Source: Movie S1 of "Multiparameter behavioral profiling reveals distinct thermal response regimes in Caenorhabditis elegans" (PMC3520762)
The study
The authors warm single freely crawling C. elegans with a 0.5 s infrared laser pulse, film each animal for 15 s, and score several features of its behaviour. They compare the laboratory strain N2 with mutants affecting the nervous system, using pulses that raise the temperature by 0.4 to 9.1°C.

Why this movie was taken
It is the N2 example for the weakest pulse, 0.4°C above a baseline of about 20°C. One hermaphrodite, picked as a mid to late L4 about 24 h earlier, crawls on an agar plate spread with E. coli OP50. The pulse is given to a forward-moving worm; the beam (1.5 mm wide) heats the whole animal. Single-panel greyscale stereomicroscope view, no fluorescent marker; the worm is the dark shape. Assays were recorded at 14 or 28 frames per second; 210 frames would fit 15 s at 14 per second, but this is not stated for this file. The pulse time is not given, and there is no clock or scale bar in the frames shown.

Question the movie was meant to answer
Does a normal worm change its movement after a very small, brief warming, and if so how and when?

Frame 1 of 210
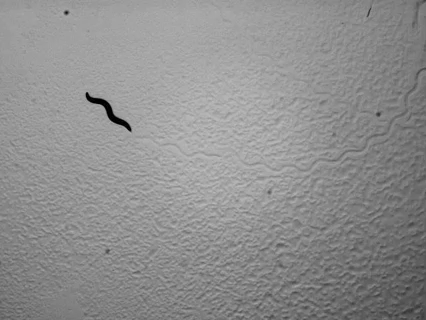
This young adult hermaphrodite crawls on its side, so its undulations are dorsoventral bends. B-type motor neurons contract body-wall muscle on one side while GABAergic D-type neurons relax the opposite side, and the bend travels from head to tail, pushing the animal forward against the agar. Known circuitry places AVB and PVC interneurons upstream of forward crawling, while AVA, AVD and AVE drive A-type motor neurons for reversal.

The pulse will ask whether warming of 0.4°C can shift that balance. In other work, AFD neurons respond to very small temperature changes through cGMP signalling, and AWC also senses temperature; FLP in the head and PHC in the tail contribute to noxious heat avoidance. Because the beam heats the whole animal, it gives no head-to-tail direction cue, so a slowing, speeding up or reversal would reflect how the nervous system weighs these inputs.

The worm now holds alternating bends along its body, the posture of coordinated crawling. Its wavy track through the lawn leads up to the more tapered end, which is therefore probably the tail, with the head at the opposite end. That fits recent forward movement, but one frame cannot show speed or whether the pulse has come.

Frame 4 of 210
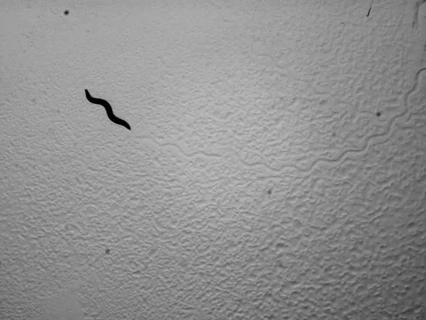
The worm is crawling forward, so its forward motor circuit is engaged. The end away from the track advances steadily through the interval and the tail end follows by a smaller step, which strengthens the earlier head and tail assignment. The midbody bends stay almost in place on the agar while the body slides through them, so each bend shifts tailward relative to the animal. This is the expected result of B-type motor neurons passing contraction backward along the body, with the agar resisting sideways slip.

The head also reaches out beyond its first bend and its tip swings slightly outward. Head and neck motor neurons are probably starting the next bend, which the trunk will follow.

The worm shows no pause or reversal. If the file runs at 14 frames per second, this covers only about 0.2 s, so it is best read as a short sample of ongoing crawling; whether warming has begun cannot be told.

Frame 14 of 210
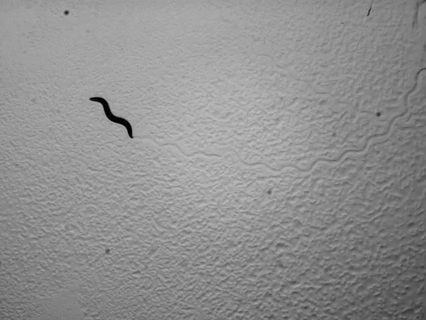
The worm stops advancing and begins a reversal, so control has probably passed from the forward circuit to the AVA, AVD and AVE group that drives A-type motor neurons. Its body almost stalls for a frame or two and then, from about frame 6, the tail pushes back toward the old track while the head withdraws, by roughly a seventh of a body length so far.

The midbody bends again stay nearly fixed on the agar, but the body now slides through them tail first. A new bend forms at the tail and the former head bend runs off the front, so the wave travels headward, as expected when A-type neurons lead. The head withdraws along its own path, which explains most of its apparent swing.

A reversal this early could be a response to the 0.4°C pulse. In other work, brief heating of the head by a fraction of a degree can trigger reversal (PMC3703451); AFD and FLP sense strong heat (PMC3308950), and AWC drives heat-evoked reversals in briefly food-deprived worms (PMC13652537), so the sensor here is a guess. Without the pulse time, a spontaneous reversal, which fed N2 worms often make, cannot be excluded.

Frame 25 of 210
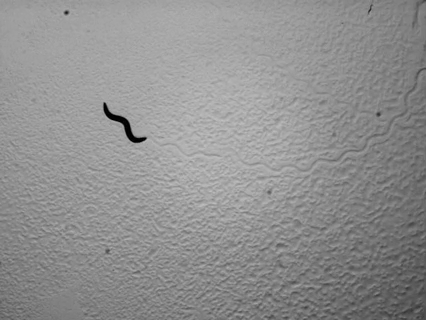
The worm sustains its reversal, so the backward command state (AVA, AVD and AVE driving A-type motor neurons) has probably remained dominant. It backs up by roughly another quarter of a body length, for a total of about 0.4, at a nearly even pace of a little over 2% of its length per frame, with no pause or return to forward crawling. It had already reached about this pace within a few frames of reversing, so the backward drive seems to have come on quickly rather than building up.

The tail now leads by making its own bend: its tip hooks to the side opposite the previous bend, then extends as the body feeds in behind it. Because the tail dips beside the old track before meeting it again, its muscles are probably generating a fresh wave rather than passively retracing the groove. The trunk slides through its existing bends, which run off at the head.

The head trails with little independent sweeping. In touch-evoked reversals, tyramine from RIM suppresses head oscillations through LGC-55; the same may happen here. No sharp turn has begun. Persistence suggests a committed reversal, but does not reveal whether warming triggered it.

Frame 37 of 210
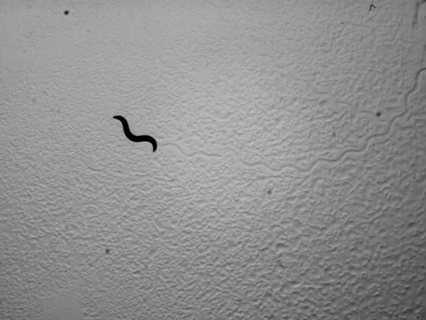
The worm keeps reversing, and its backward circuit shows no sign yet of giving way to forward drive. The animal backs up a little over another quarter of a body length at a nearly even pace, bringing the reversal to roughly two-thirds of a body length. At 14 frames per second this would be about a third of a body length per second, so it is steady travel without a further burst.

The tail has completed another alternation: it first straightens, then curls strongly to the other side, diverging from the old track. This supports the earlier inference of active posterior bending, probably by A-type motor neurons, which in other work can act as local oscillators during backward movement. The trunk follows through bends that stay nearly fixed on the agar.

The head's curve mostly retraces the path of the neck as it withdraws. The head starts no deep turn of its own, so an omega turn has not begun.

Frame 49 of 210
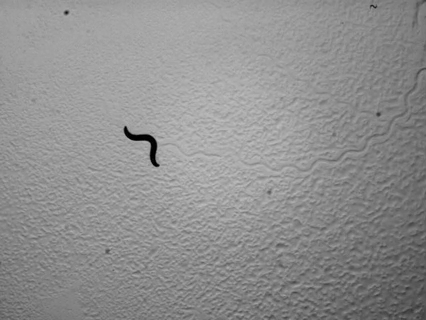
The worm is still reversing, with no sign that its backward circuit is weakening. It covers roughly another quarter of a body length at an even pace, bringing the total to about 0.95 of a body length.

The tail straightens and then bends to the opposite side, so posterior muscles have again switched from one side to the other. The previous two tail hooks peaked about 15 frames apart (about 1 s at 14 frames per second), and the present one is still deepening 12 frames after the last. This fits a steady rhythm, probably paced by A-type motor neurons.

The last, strong tail bend has now been passed into the trunk, which follows it around a nearly right-angled curve. The rear half therefore leaves the old groove, although one side of an undulation does not set the course: the animal as a whole is still backing along nearly the same line it came in on.

The head withdraws along the neck's path, with no active sweep or omega turn. In other work, longer reversals more often end in such a turn (PMC3614513), so the switch back to forward crawling is the next informative moment.

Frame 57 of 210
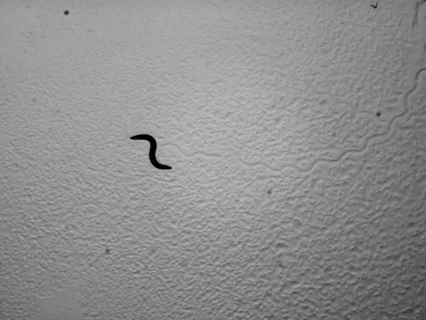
The worm remains in reversal, with its backward circuit apparently still dominant. It backs up by roughly another fifth of a body length, for a total of about 1.15 body lengths. That is a little faster per frame than before, but the gain is close to measurement error, so there is no sign of the slowing that might precede a switch to forward crawling.

The tail hook deepens for two more frames, peaking about 14 frames after the previous one, then opens and straightens as more body feeds through the bend behind it, while the old head curve runs off the front. The headward wave thus continues at its earlier rhythm, with the tail now between hooks. The tail points roughly parallel to the old track, so the sharp bend has taken the body out of the old groove without turning the overall backward course.

The head straightens as it withdraws along the neck's path, without active sweeping, and no omega turn has begun.

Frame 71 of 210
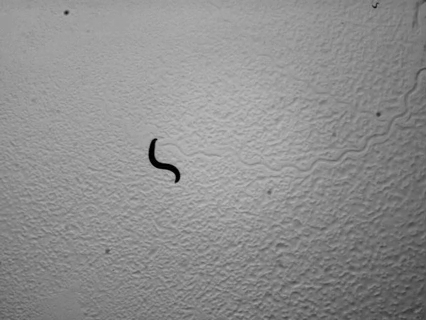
The worm is still reversing for most of this interval, but its trunk slows over the last three or four frames and has almost stopped by the end, while its head begins a bend of its own, perhaps preparing to switch from backward to forward crawling. The body adds roughly 0.3 body lengths, for a total of about 1.4 to 1.5.

The tail hooks strongly to the side opposite its last bend, so posterior muscles have alternated again. This hook peaks about 18 frames after the previous one, against 14 to 15 before, so the rhythm lengthens near the end of the reversal.

The head first follows its old curve out, then in the last few frames its tip swings past the neck's path and hooks to the opposite side, deepening the bend behind it. Head motor neurons such as SMD are probably engaged, perhaps as head suppression lifts. This could begin an omega turn, in other work usually ventral, or be only the headward wave reaching the tip. Neither the ventral side nor a deep body fold is visible.

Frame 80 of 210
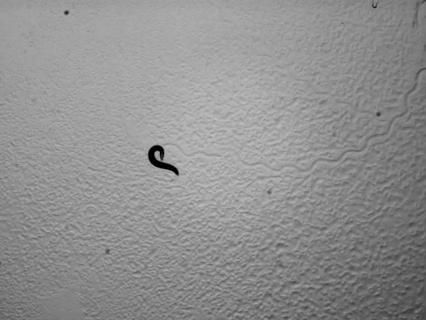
The worm ends its reversal and folds into an omega turn, so control is probably passing from the AVA-led backward circuit to neurons for turning and forward crawling. The tail tip stalls at first, then is drawn back along its own hooked path as the hook opens, the first sign that the rear is following the head again. If the file runs at 14 frames per second, the reversal lasted roughly 4 to 5 s.

The head's hook deepens steadily rather than running off the tip, which settles the earlier doubt: this was the start of an active turn. The head swings through nearly a half circle until it points back at the midbody, almost closing the loop. In other work, SMD and RIV motor neurons help drive such bends, usually ventrally, so the inner side is probably ventral.

Reversal plus omega turn is a typical escape and reorientation sequence, but it also occurs spontaneously, so the link to the 0.4°C pulse remains unproven.

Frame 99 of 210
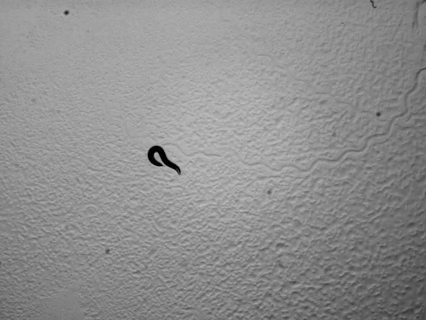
The worm has passed through the closed omega turn and is crawling forward out of it, so AVB and PVC drive through B-type motor neurons has probably taken over again. The head first meets the body, closing the loop, then slides along or over the tail and emerges beyond it while the tail is drawn back around the bend. The ends overlap midway, but the emerging tip looks paler, as the head did before, which supports the swap. The head gains roughly two-fifths of a body length, about 1.4 s at 14 frames per second.

The deep bend stays almost fixed on the agar while the body slides through it, so it shifts tailward, opposite to the reversal. The head tip then curves again, so head motor neurons are probably restarting normal undulation.

The turn points the head close to where the tail had pointed, nearly opposite to the heading before the reversal. The head is still bending, so the course it will take is not yet set.

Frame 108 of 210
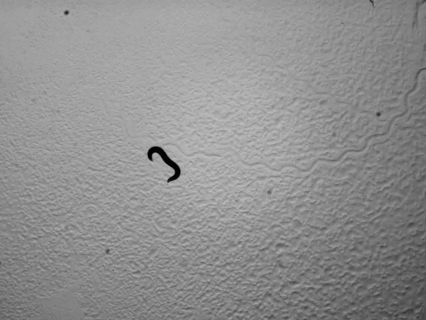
The worm is crawling forward out of its omega turn, which supports the earlier reading that drive has returned to AVB, PVC and B-type motor neurons. It gains a little under a fifth of a body length in nine frames, about the same pace as while folded. The tail slides free of the trunk and around the old deep bend, which stays nearly fixed on the agar and now lies in the rear of the animal. This confirms that the paler, leading end is the head.

The head deepens the curve it had just begun into a strong hook on the same side as the omega bend, probably ventral, with only a shallow opposite bend between them. Head motor neurons are probably restarting undulation with a large head swing; one swing cannot show whether any ventral bias from the turn persists.

This hook swings the head partly back toward its original direction, while most of the body still points the other way, so the next bends will show the final course.

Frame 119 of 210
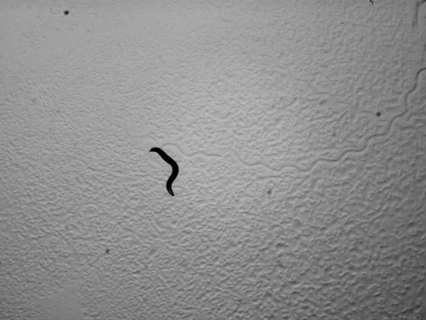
The worm continues forward, and its head now bends away from the omega side, so it has probably returned to ordinary dorsoventral undulation under AVB, PVC and B-type motor neurons. The head first reaches out of its hook, then swings its tip to the opposite, probably dorsal, side and begins a new bend there. The previous hook was therefore probably just a large head swing, not a continuation of the ventral turn.

The animal gains roughly a sixth of a body length in 11 frames. Its former head hook stays nearly fixed on the agar and now lies in the trunk, while the tail withdraws along its own curve through the old omega bend. This tailward wave confirms coordinated forward propulsion.

The body axis now lies roughly 145° from the original course and the head tip points almost straight back, so the reversal and omega turn have produced a large reorientation, close to a turnabout at this moment of the head swing. Further bends will show whether this heading holds.

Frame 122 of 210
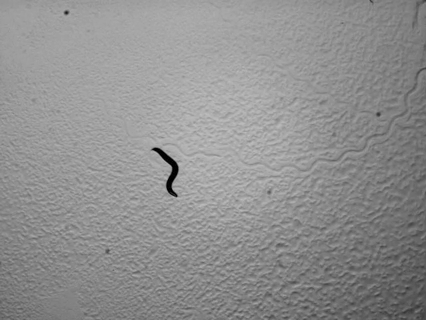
The worm keeps crawling forward, and its head deepens the bend away from the omega side, consistent with head motor neurons continuing normal dorsoventral alternation while B-type motor neurons carry earlier bends tailward. Over the first two frames the head tip swings further to the probable dorsal side, then reaches slightly outward along its new direction, so the swing has probably neared its limit.

The trunk bends stay almost fixed on the agar, and the tail slides forward along its own curve by only about a twentieth of a body length. That pace is close to that of the previous interval, so the animal shows neither a pause nor a renewed reversal.

The head now points more toward where the worm came from, but this is one side of a head swing and does not yet set the final course. At 14 frames per second the interval is only about 0.2 s.

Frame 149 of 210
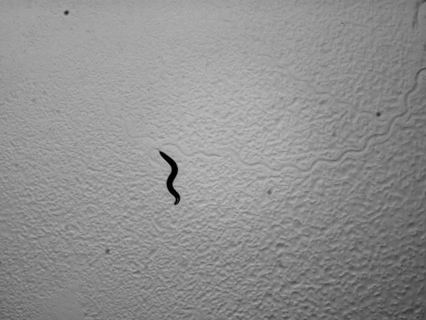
The worm slows and nearly stops crawling while its head keeps moving, so drive to the trunk has probably dropped without engaging the backward circuit. Forward travel continues over the first nine or so frames, as the tail straightens out of its hook and the head reaches out. The trunk bends and tail then hold almost still on the agar for about 18 frames (1.3 s at 14 frames per second). Tail travel totals only about 0.15 body lengths, well below the earlier pace.

In the last nine frames the head bends back toward the omega side, probably ventral, forming a hook. Head motor neurons such as SMD and RMD can move the head independently of the trunk, so this may be exploratory bending or the first step of renewed crawling.

In other work, dopamine slows worms on bacteria; ordinary pausing on food after a turn is therefore plausible. A delayed effect of warming cannot be excluded.

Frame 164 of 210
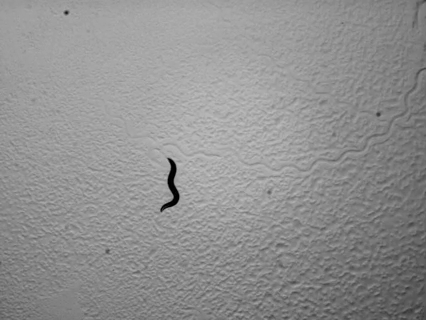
The worm leaves its brief pause by resuming forward crawling, so the AVB and PVC drive through B-type motor neurons has probably recovered. The trunk moves again almost from the start: the tail slides forward along its own curve by about 0.15 to 0.2 body lengths, at a fairly even pace a little below that before the pause.

The head first extends its hook further toward the omega side. In the last few frames its tip turns outward to the opposite side, probably dorsal, while the hook stays nearly fixed on the agar and becomes a bend in the neck. The hook seen during the pause was therefore the first step of renewed crawling, later joined by the trunk, rather than exploration alone.

The body axis now lies about 125° from the worm's original course, so much of the large reorientation is holding. With no second reversal, the animal has recovered its forward state, whether or not warming caused the earlier escape-like sequence.

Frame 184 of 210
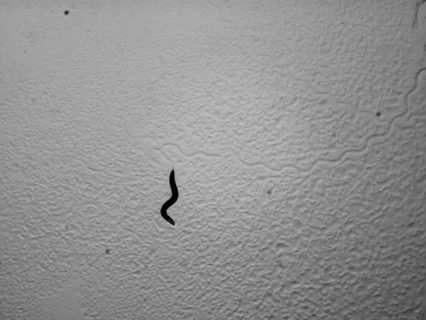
The worm keeps crawling forward through a full head swing, so its forward circuit (AVB and PVC driving B-type motor neurons) has probably stayed in control since the pause. The head tip first turns outward to the probable dorsal side, deepens into a hook there, then reaches forward out of it over the last few frames. Head and neck muscles have thus alternated sides, and the earlier hook now sits in the neck as a bend that B-type motor neurons should carry tailward.

The trunk bends stay nearly fixed on the agar while the tail slides through its curve and straightens, by about 0.2 body lengths at a fairly even pace. That is roughly half the per-frame pace of the reversal, so the vigorous escape-like movement has not returned. Slow crawling is typical on food, and the brief initial sample is too short to say whether this is slower than before the reversal.

The body axis still lies across the original course, so the reorientation persists.

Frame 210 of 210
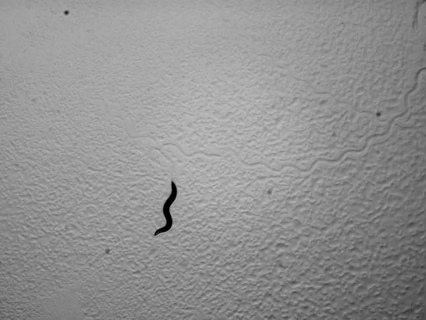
The worm ends the movie still crawling forward, after another brief drop in trunk drive that did not turn into a reversal. The tail barely moves for the first 9 to 13 frames, under a second at 14 frames per second. It then slides steadily along its own path by about 0.15 to 0.2 body lengths, so B-type motor neuron output has probably recovered.

The head keeps moving throughout: its tip swings from the probable dorsal side to the omega side, hooks there, then reaches forward. The earlier neck bend stays nearly fixed on the agar and now lies near midbody, confirming that it was carried tailward.

Overall, the animal reversed early, made an omega turn, then crawled slowly on a new heading. This would fit a rapid, transient response to 0.4°C of warming, perhaps through AFD. However, without the pulse time or an unheated control, this single animal cannot exclude spontaneous behaviour.

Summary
The worm crawls by passing dorsoventral bends along its body. Known circuitry assigns forward drive to AVB, PVC and B-type motor neurons, and backward drive to AVA, AVD, AVE and A-type motor neurons. Times assume 14 frames per second.

The worm crawls forward in frames 1–4, stalls at frames 4–5, and reverses from about frame 6 (0.4 s). It backs up by about 1.4 to 1.5 body lengths, at roughly a third of a body length per second, with its bends travelling headward, until about frame 71 (5 s). The trunk starts forward again by frame 73 as the head folds into an omega turn, and the worm has crawled out of the loop by frame 99 (7 s). The trunk nearly stops around frames 130–147 (9.3–10.5 s), resumes, and slows again in frames 185–195. The worm ends on a heading roughly 115° to 125° from its original one.

Thermosensors may have tipped the balance from forward to backward drive. AFD and FLP sense strong heat (PMC3308950), and AWC drives heat-evoked reversals in briefly food-deprived worms (PMC13652537). No neural activity was recorded, so these cell assignments are inferences.

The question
The movie answers this partly. The worm does change its movement: it reverses from frame 6, makes an omega turn (frames 71–99), and then crawls forward at about half its reversal speed, with pauses. If the pulse came near the start, this is a response within about half a second, with forward crawling regained by 5 to 7 s.

The timing favours such a response. In the study's 9.1°C movie of another N2 worm, reversal also starts at frames 5–6, at about twice this pace, which suggests that both clips start close to the pulse. In other work, brief heating of the head by a fraction of a degree can trigger the same reversal, omega turn and forward sequence (PMC3703451).

The movie alone still cannot show that 0.4°C of warming was the cause. The pulse is unmarked, forward crawling is sampled for only a few frames beforehand, and fed worms often reverse spontaneously (PMC13652537). Unheated controls and many animals are needed to establish cause and delay.

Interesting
1. The tail bends actively during reversal. It hooks to alternate sides and leaves the old track, with hooks peaking near frames 22, 37, 51 and 69, so 14 to 18 frames (1 to 1.3 s) apart. A-type motor neurons can oscillate locally to drive backward movement (PMC5780044) and may generate this rhythm. I am confident of the bending, less so of its source; calcium imaging or silencing posterior A-type neurons would test it.

2. The head and trunk can uncouple. The head bends while the trunk is almost still (frames 141–147, and 185–195). Trunk drive may fall separately from head drive, perhaps through food-related dopamine. I am moderately sure of the uncoupling; dopamine-deficient *cat-2* mutants and food-free plates would test the cause.

3. A second animal about one-fifth of the worm's length, probably a young larva, also seems to reverse and turn. It lies nearly still at the end of its own track, backs along that track from about frame 13, curls, then from about frame 76 moves off with the other end leading and leaves by frame 137. It is more than four adult body lengths away, so it should lie outside a 1.5 mm beam centred on the adult. Its similar timing may be chance, or a hint of some shared disturbance such as plate vibration. I am fairly sure it is alive and changes direction, unsure which end is its head; laser-off trials and larvae deliberately placed outside the beam would test this.

